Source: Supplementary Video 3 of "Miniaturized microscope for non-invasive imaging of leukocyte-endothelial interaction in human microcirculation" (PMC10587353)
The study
The authors build a miniature oblique back-illumination microscope (mOBM) and use it to film blood cells, without labels, in small vessels of the inner lower lip of a human volunteer, comparing healthy and locally inflamed tissue.

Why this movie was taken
It is the inflamed-tissue example, from lip mucosa affected by a canker sore. There is no dye or marker: grey levels show phase-gradient contrast, which gives cell edges a shaded, relief-like look, plus absorption of the 530 nm light by haemoglobin, which darkens red cells but not leukocytes. Single panel, taken with an earlier version of the instrument. Acquired at 200 frames per second; the file has many repeated frames (about 457 distinct of 3195), so the real time per file frame is uncertain. The paper's processing for such videos includes registration, cropping and Kalman-filter smoothing of blood flow, so fast-flowing cells may be blurred out. Scale bar 20 µm.

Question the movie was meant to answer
How do individual leukocytes move and interact with the vessel wall, and with each other, in inflamed mucosa?

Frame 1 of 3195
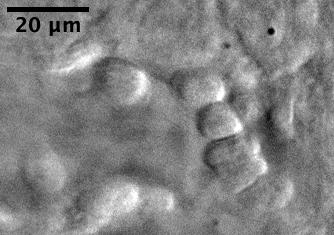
The film shows a small blood vessel in inflamed lip mucosa, probably a postcapillary venule, where leukocytes meet the endothelium. From work in other venules, cytokines from injured tissue make endothelial cells display P- and E-selectin, whose short-lived bonds let leukocytes roll against the drag of flow; chemokines then activate integrins such as LFA-1, which grip ICAM-1 and arrest the cells, some of which later crawl and cross the wall. Healthy endothelium holds few. The movie asks how individual cells move along this wall and affect one another.

Here leukocytes already crowd the vessel's margins. At least three rounded cells, each roughly 10 µm across, are stacked along one side, another sits upstream or downstream of them on the same margin, and more lie along the opposite side. They lack the darkening that haemoglobin gives red cells, and their size suits neutrophils or monocytes, though the contrast cannot tell these apart. Neighbours in the stack press together with flattened faces, so they deform where they touch. The smooth space between the margins is probably lumen, where fast red cells are blurred away by smoothing. Sharp outlines suggest slow or halted leukocytes, but one frame cannot separate rolling from firm adhesion, or give flow direction.

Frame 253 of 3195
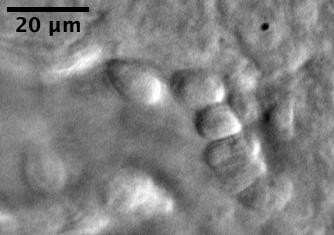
Two leukocytes now creep along the vessel wall while the stacked cells hold their places, so this endothelium carries both mobile and arrested cells. The lone cell on the stack's margin advances about 3–4 µm toward it and stretches from a rounded shape into a teardrop, its trailing end drawn to a point. During the first half of the interval a pale wedge reaches ahead of it toward the first stacked cell, and the body then moves into that space. The wedge may be a spreading leading edge, which would favour active crawling, or a faint neighbouring cell. Blood drag pulling the body forward while rear bonds release last could also shape the teardrop, and the uncertain timing prevents a speed estimate.

On the opposite margin, a larger leukocyte moves the same way and closes up on a smaller neighbour, whose leading edge stays put. The cleft between them disappears, so the adherent cell may be blocking the newcomer, though the two could simply overlap in depth. The shared direction suggests flow toward the stack, placing the lone cell upstream. The stack's fixed positions and flattened contacts favour firm adhesion, probably integrin-mediated, over rolling.

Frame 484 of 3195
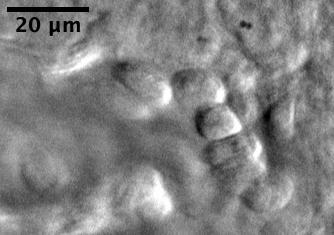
A new leukocyte joins the lone cell on the stack's margin and rolls or creeps forward beside it. It was absent there at first, so it arrived relatively fast. It then slows but still gains ground, covering roughly 6 µm while the teardrop cell advances about 2 µm and closes the gap to the first stacked cell. Two leukocytes under similar flow thus move at different rates, probably because the teardrop cell carries more, or longer-lived, adhesive bonds. The newcomer may be slowed by the wall or by its neighbour; in other venules, L-selectin binding PSGL-1 lets adherent leukocytes capture passing ones. Its softer outline puts it at another depth, so the overlap does not prove contact.

On the opposite margin, the larger leukocyte's rear and crest shift forward while the front of the pair stays fixed, which supports blocking, though overlap remains possible. The upper stacked cells stay put, as expected for firm arrest.

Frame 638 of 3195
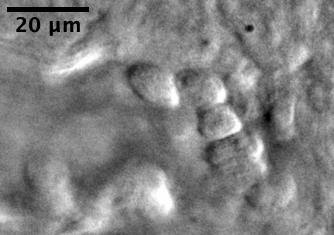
The newcomer slips past the teardrop leukocyte and moves on to the lumen side of the stack, so any hold between the two was brief or never formed. It travels about 12 µm, quickest in the middle of the interval, then slows beside the second stacked cell. That is consistent with rolling on short-lived selectin bonds, followed by stronger wall adhesion, capture by the arrested cells or simple obstruction. Its blurred outline still leaves it at another depth, so contact is unproven.

The teardrop cell advances only about 2 µm at its front, but its rear moves nearly twice as far. It shortens and closes against the first stacked cell, probably as rear bonds release or the tail contracts while its neighbour blocks the front. The first cell's exposed part narrows, through compression or overlap; its far edge and the cells below barely move, so arrest persists.

The opposite pair's front also holds. Upstream on that margin, another leukocyte becomes clearer, either arriving or coming into focus.

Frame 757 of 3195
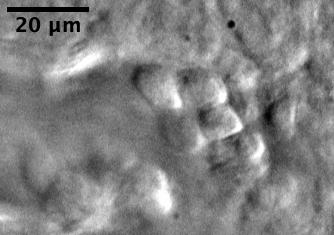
The newcomer slows and settles against the stack, so leukocytes already held on the wall probably act as an obstacle or an adhesive surface for later arrivals. Its leading edge advances another 4–5 µm, mostly early in the interval, then nearly stops beside the junction of the second and third stacked cells. Its outline also sharpens, suggesting it has moved closer to their depth. Contact is therefore more plausible than before. Integrin bonds to endothelium, PSGL-1–L-selectin bonds between leukocytes or simple wedging could each hold it; this short pause cannot tell them apart or prove firm arrest.

The teardrop leukocyte gains only about 1 µm, its rear slightly more than its front, as expected if the first stacked cell blocks it. The first two stacked cells keep their places. On the opposite margin the pair's front also holds, while the upstream leukocyte blurs again, so its earlier appearance may have been a focus change. Fleeting patches in the lumen are probably smoothed traces of faster blood cells, suggesting that flow continues.

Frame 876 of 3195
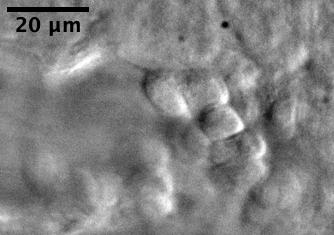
The teardrop leukocyte is working around its blocked position, so the first stacked cell slows it without fully stopping it. Its lumen-facing front slides about 3 µm along that neighbour's flank toward the second stacked cell, mostly late in the interval, and its rear keeps pace. This fits drag peeling rear bonds while new ones form ahead, although active crawling could look the same. The first two stacked cells barely shift, so their anchorage withstands whatever push they receive.

The newcomer's sharp edge fades and its faint outline extends slightly farther along the stack. It may be creeping on or leaving the focal depth, so its earlier pause still does not establish firm arrest.

On the opposite margin, another leukocyte appears quickly on the lumen side of the pair, then moves forward about 4–6 µm more slowly as the pair's front holds. Near the end, the pair's bulky body loses about half its brightness within some 30 file frames, while a pale trace starts from there across the lumen, toward the far side of the stack. The larger member of the pair has probably been released into flow, perhaps pushed by the new arrival, though a passing cell that shades the pair could look similar.

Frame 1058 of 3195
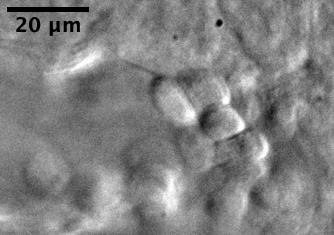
A leukocyte carried by the flow is caught downstream of the stack, while late arrivals creep into spaces around the arrested cells. In the first 20 or so file frames, a pale trace runs on from the opposite margin across the lumen and ends as a rounded leukocyte some 17–18 µm from the pair. This makes capture from flow much likelier than a focus change, and the cell is probably the pair's larger member, released and caught again. It then creeps about 2 µm farther, so wall bonds have slowed it but not fixed it.

The newcomer advances another 3–4 µm along the stack, then nearly stops beside the third stacked cell as its outline clears. Its earlier pause was therefore not firm arrest; it may be wedged or gaining bonds now.

The teardrop leukocyte slides roughly 2 µm along the first stacked cell's flank, its rear slightly ahead of its front in distance. A thin line behind it grows clearer as it moves away. This could be uncovered vessel wall or a membrane tether, such as those trailing rolling neutrophils in other studies (PMC8230032). On the opposite margin, the lumen-side cell closes over what remains of the pair, whose front shifts about 1 µm. The first two stacked cells shift less than 1 µm.

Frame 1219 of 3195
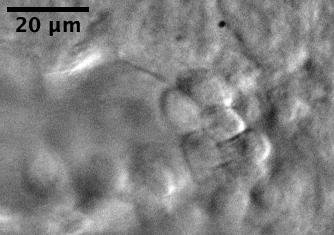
The gap between the two groups of leukocytes narrows, because cells behind keep advancing while those in front barely yield. The lumen-side cell beside the opposite margin moves about 3–4 µm, fastest early, then slows as its front reaches the newcomer's rear, and the newcomer itself gains only about 2 µm. Both fit rolling or creeping leukocytes slowed by cells ahead, though depth overlap still leaves contact unproven. Farther upstream, another blurred leukocyte follows by a similar distance.

The teardrop cell slides 2–3 µm, mostly late, and rounds up, probably as its rear bonds release. Its front now overlaps the rear of the second stacked cell, whose far edge stays fixed, so that anchor still holds. The thin line behind stays in place and lengthens while the cell's rear moves away from it, which favours exposed vessel wall over a membrane tether. Brief smudges in the lumen suggest that blood still passes this partial obstruction.

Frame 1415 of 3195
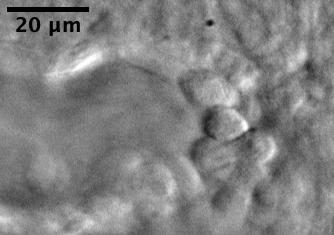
Blood flow tears the teardrop leukocyte from the cluster, so its long, slow advance ended in release rather than firm arrest. It fades from its place early in the interval, while a pale patch sweeps from its front across the second stacked cell, about 18 µm downstream in some 25 file frames. The patch lingers briefly beyond the third cell's far edge and is largely gone soon after. This route along the stack supports release into flow over a focus change or wall crossing, and the pause suggests a short-lived recapture. Sliding to the stack's lumen side may have cost the cell endothelial bonds and exposed it to more drag.

The first two stacked cells stay in place, and the second rounds up. The third cell's far edge creeps forward just over 1 µm, so not all of the core is fully arrested. The first cell's intact outline suggests its earlier narrowing was mostly overlap, not compression. The thin line persists without the departed cell, which supports vessel wall and argues against a tether.

The newcomer creeps about 3 µm farther along the stack and rounds at its rear. Behind it, the lumen-side cell's front gains 2–3 µm, and an upstream leukocyte follows similarly, while the front of the pair holds.

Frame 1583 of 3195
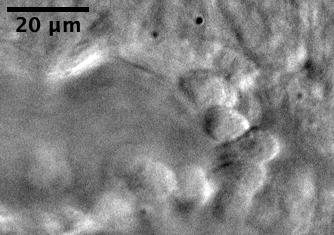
The newcomer also lets go, so its long pause against the stack was not durable arrest. It holds its place at first. A pale patch then moves down the lumen to its rear, probably a passing cell or a gap between red cells, and the newcomer fades before mid-interval as a brief trace sweeps past the third stacked cell. Flow therefore probably carried it downstream, and a collision may have freed it, though one coincidence cannot show that. This is the second loss from the stack's lumen side, where cells may have few endothelial bonds, weak leukocyte–leukocyte bonds and more exposure to drag.

Its departure exposes the third stacked leukocyte and the cell downstream, both with continuous outlines. It had therefore overlain them in part, which weakens the idea that it was wedged between cells. The third cell's far edge advances about 1 µm, largely as the newcomer passes, while the first two cells stay anchored. A dark streak seen across the newcomer stays after it leaves, so that streak probably belongs to a deeper cell or the wall.

The lumen-side cell behind it advances about 3 µm, mainly while the newcomer disappears and more slowly afterward. The blocked path may have opened, although the motion could be independent. The front of the pair still holds.

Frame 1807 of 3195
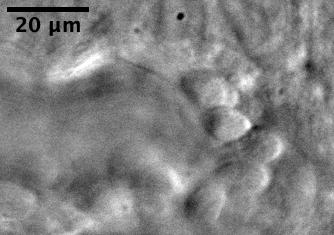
The lumen-side leukocyte on the opposite margin keeps sliding along the wall toward the cells downstream of the stack. Its front advances about 3 µm without a break, but its rounded body fades to a narrower shape in the first third of the interval. It may be settling deeper along the margin and gaining wall bonds, or an overlying cell may have left it exposed. No trace runs downstream as it did in the two earlier losses, so a third release is not supported.

The next leukocyte upstream does not rush forward behind it. It sharpens and nearly stalls, then its front gains about 2 µm late, so its own adhesion, rather than the cell ahead, may set its pace. Its body blurs as the tissue shifts, so focus may contribute.

The first two stacked cells stay anchored; the third and its downstream neighbour look rounder and shift by no more than about 1 µm, perhaps with the tissue. Dark bands curving along the vessel wall are probably smoothed red-cell traces, suggesting that blood still flows past. A rounded cell also appears far upstream at the end, either arriving or entering focus.

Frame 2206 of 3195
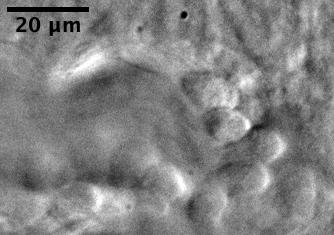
Leukocytes keep entering this inflamed stretch in file, while those at the cluster stay held. The rounded cell that appeared far upstream on the opposite margin travels about 15 µm toward the cluster, in small, fairly even gains with one quicker advance near the middle. This supports its arrival by movement rather than a focus change. Such sustained, slow travel along the wall suits rolling on repeatedly broken and remade selectin bonds, though crawling is possible. Another leukocyte follows close behind, and the cleft between them moves forward too, so the wall is probably slowing cells in succession. The leader now fills the gap behind a blurred, rounded body, which may be a slower cell or lie at another depth.

Nearer the cluster, the stalled leukocyte's front gains only 1–2 µm, consistent with stronger adhesion or blockage ahead. The stacked cells hold their places. Curved, changing streaks in the lumen probably trace continuing blood flow, so these cells withstand drag.

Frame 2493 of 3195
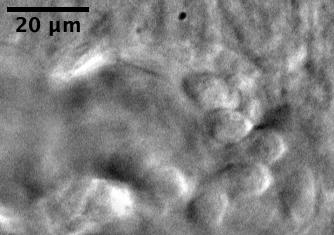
Leukocytes arriving along the opposite margin are bunching behind the cluster, because the follower moves faster than the leader. The leader gains about 7 µm, at roughly two-thirds of its earlier pace, as it nears the almost stationary stalled leukocyte. The follower's front advances roughly 8–9 µm, so the leader's exposed part narrows and ridges crowd behind it. The leader may be squeezed or partly overlain; contact is not proven. Both still suit slow rolling, with the leader probably gaining bonds or meeting resistance ahead. Crawling could produce the same spacing.

The first two stacked cells hold their places, and the third and its downstream neighbour barely shift, so firm arrest of this core still fits. Late on, a dark patch grows beside the second stacked cell, on its side away from the lumen. Haemoglobin in red cells slipping behind the stack could cause it, but so could a phase-gradient shadow from a tissue or focus shift. Changing dark patches in the lumen suggest continuing flow past the narrowing gap.

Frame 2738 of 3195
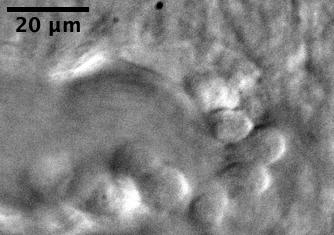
The queue upstream of the cluster is compacting, because the cell behind keeps arriving while the leader slows. The leader's front gains only about 3 µm, a little more early than late, against roughly 7 µm in the previous interval, and the stalled cell's front barely moves. The rear edge of the queue advances about 9–10 µm in the same time, so the follower has probably moved up against, over or beneath the leader. The ridges between them soften as the pair becomes harder to separate, which fits overlap in depth as well as pressing together. The leader's own wall bonds or the stalled leukocyte ahead could set the block.

Farther upstream, a pale rounded body on the lumen side persists without clear advance; it may be an out-of-focus leukocyte held there.

The second and third stacked cells remain anchored. The first blurs in place, as does a cell downstream, so focus change is likelier than detachment. The dark patch beside the second cell shrinks early to a narrow line, so lasting red-cell trapping there is unlikely. A pale band opens along the wall upstream of the first cell, beside shifting dark lumen streaks; it may be a plasma layer bordering flowing red cells, or simply a focus effect.

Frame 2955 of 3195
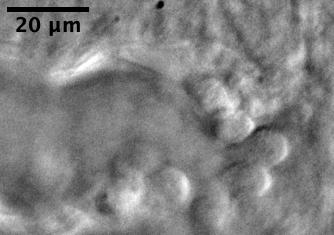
The queue upstream of the cluster has nearly stopped, so cells that arrived by slow rolling or creeping now seem to be held by their own wall bonds, the stalled leukocyte ahead, or both. The leader's front gains no more than about 1 µm and the stalled cell keeps its place. The queue's rear closes up by another 2 µm or so, mostly early, and gains a dark border, leaving one compact, rounded body. The follower may lie beneath the leader, though depth change could also hide it. The blurred leukocyte on the queue's lumen side fades in and out without net advance.

In the stack, the cleft between the first two cells disappears late as the first cell's edge seems to overlap its neighbour by 1–2 µm. It may be spreading or shifting, but nearby tissue changes appearance too, so focus is a strong alternative. The second cell's far tip and the third cell hold to within about 1 µm, supporting firm arrest. Dark lumen streaks keep changing beside these cells, probably red cells still flowing past.

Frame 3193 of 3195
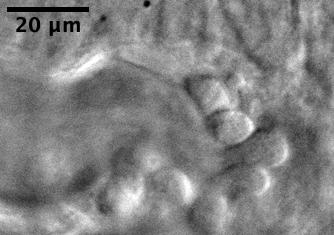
The leukocyte core ends the movie still firmly held, even as blood keeps passing it. The cleft between the first two stacked cells sharpens again, and the second shows a full, rounded rim pressed against the first. The apparent overlap noted last time was therefore probably a focus effect, not spreading. The third cell and its downstream neighbour also keep their places.

On the opposite margin, the leader stays put and the stalled leukocyte's front gains at most about 1 µm, so the queue remains held. The blurred leukocyte on its lumen side also persists without net advance, probably held by cells or wall beneath it; a small bright spot clears at its front, which could be membrane, a platelet or a focus change.

A pale band recurs between the stack and shifting dark streaks, consistent with a plasma layer beside flowing red cells. Overall, late arrivals paused and sometimes left, while the core stayed; no cell is clearly seen crossing the wall.

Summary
In inflamed venules studied elsewhere, selectin bonds let leukocytes roll and integrins arrest them. Here, in what is probably a postcapillary venule, leukocytes already form a stack on one margin at frame 1. By frames 253–1219 a teardrop-shaped cell creeps toward and along this stack, and a newcomer overtakes it (frame 638) and pauses beside the stack (frame 757). Near frames 865–895 a leukocyte, probably the larger of a pair on the opposite margin, is released and caught again about 17 µm downstream. The teardrop cell (frames 1219–1270) and the newcomer (frames 1460–1490) are then lost, each with a pale trace sweeping downstream, so release into flow is the likeliest cause. A lumen-side cell on the opposite margin slides on instead and comes to rest soon after frame 1807. Further leukocytes travel in file along that margin (frame 2206), bunch (frame 2493), compact (frame 2738) and nearly stop (frames 2955–3193). The stack persists throughout but is not immobile: in the image frame its second cell moves about 3–4 µm forward and its third cell's far edge about 7 µm, mostly before frame 1600. A bright wall patch shifts by only about 1.5 µm, so most of this is probably slow creep. Changing lumen streaks suggest that blood keeps flowing. File frames cannot be converted to reliable seconds.

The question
The movie answers it partly. It clearly shows leukocytes in one vessel moving along the wall at very different rates: near-arrest in the stack (frames 1–3193), slow creeping by the teardrop cell (253–1219), faster travel by the newcomer (484–638) and movement in file (1807–2493). Between cells, it shows slowing near held neighbours (757, 1219, 2738), sliding around or over them (876–1058), release from the cluster (1219–1270, 1460–1490) and capture downstream (865–895). It does not separate rolling from crawling, because cell rotation is not resolved. It also cannot prove leukocyte–leukocyte adhesion over blockage or depth overlap, identify molecules, or give speeds. No wall crossing is clearly seen.

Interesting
First, two leukocytes that settled on the lumen side of held cells were lost while the stack stayed, and a pale patch reached the newcomer just before it left. They may lack endothelial bonds, meet more drag or be knocked loose by passing cells. I am confident of the losses, less of the cause. Depth-resolved fast imaging in a mouse venule, with and without L-selectin or PSGL-1 blockade, could test whether residence time depends on leukocyte bonds.

Second, the stack creeps most while the teardrop cell and newcomer press along it, and little afterward. Its second cell is angular at frames 1 and 757 but rounder by 1415 and 3193. Late arrivals may push and deform held cells, or the cells may crawl and slow by themselves. The movement and shape change are clear; their cause is uncertain, since focus and overlap vary. Volume imaging with a membrane dye, and integrin blockade, would separate crowding from active crawling.

Third, arrivals compact behind a stalled leukocyte, the rear of the queue advancing about three times as far as its front (2493–2738), so held cells may seed local traffic jams that narrow the lumen. Compaction is clear; obstruction is a guess, because an adhesive patch of endothelium would look similar. E-selectin and ICAM-1 staining alongside flow mapping could distinguish them.

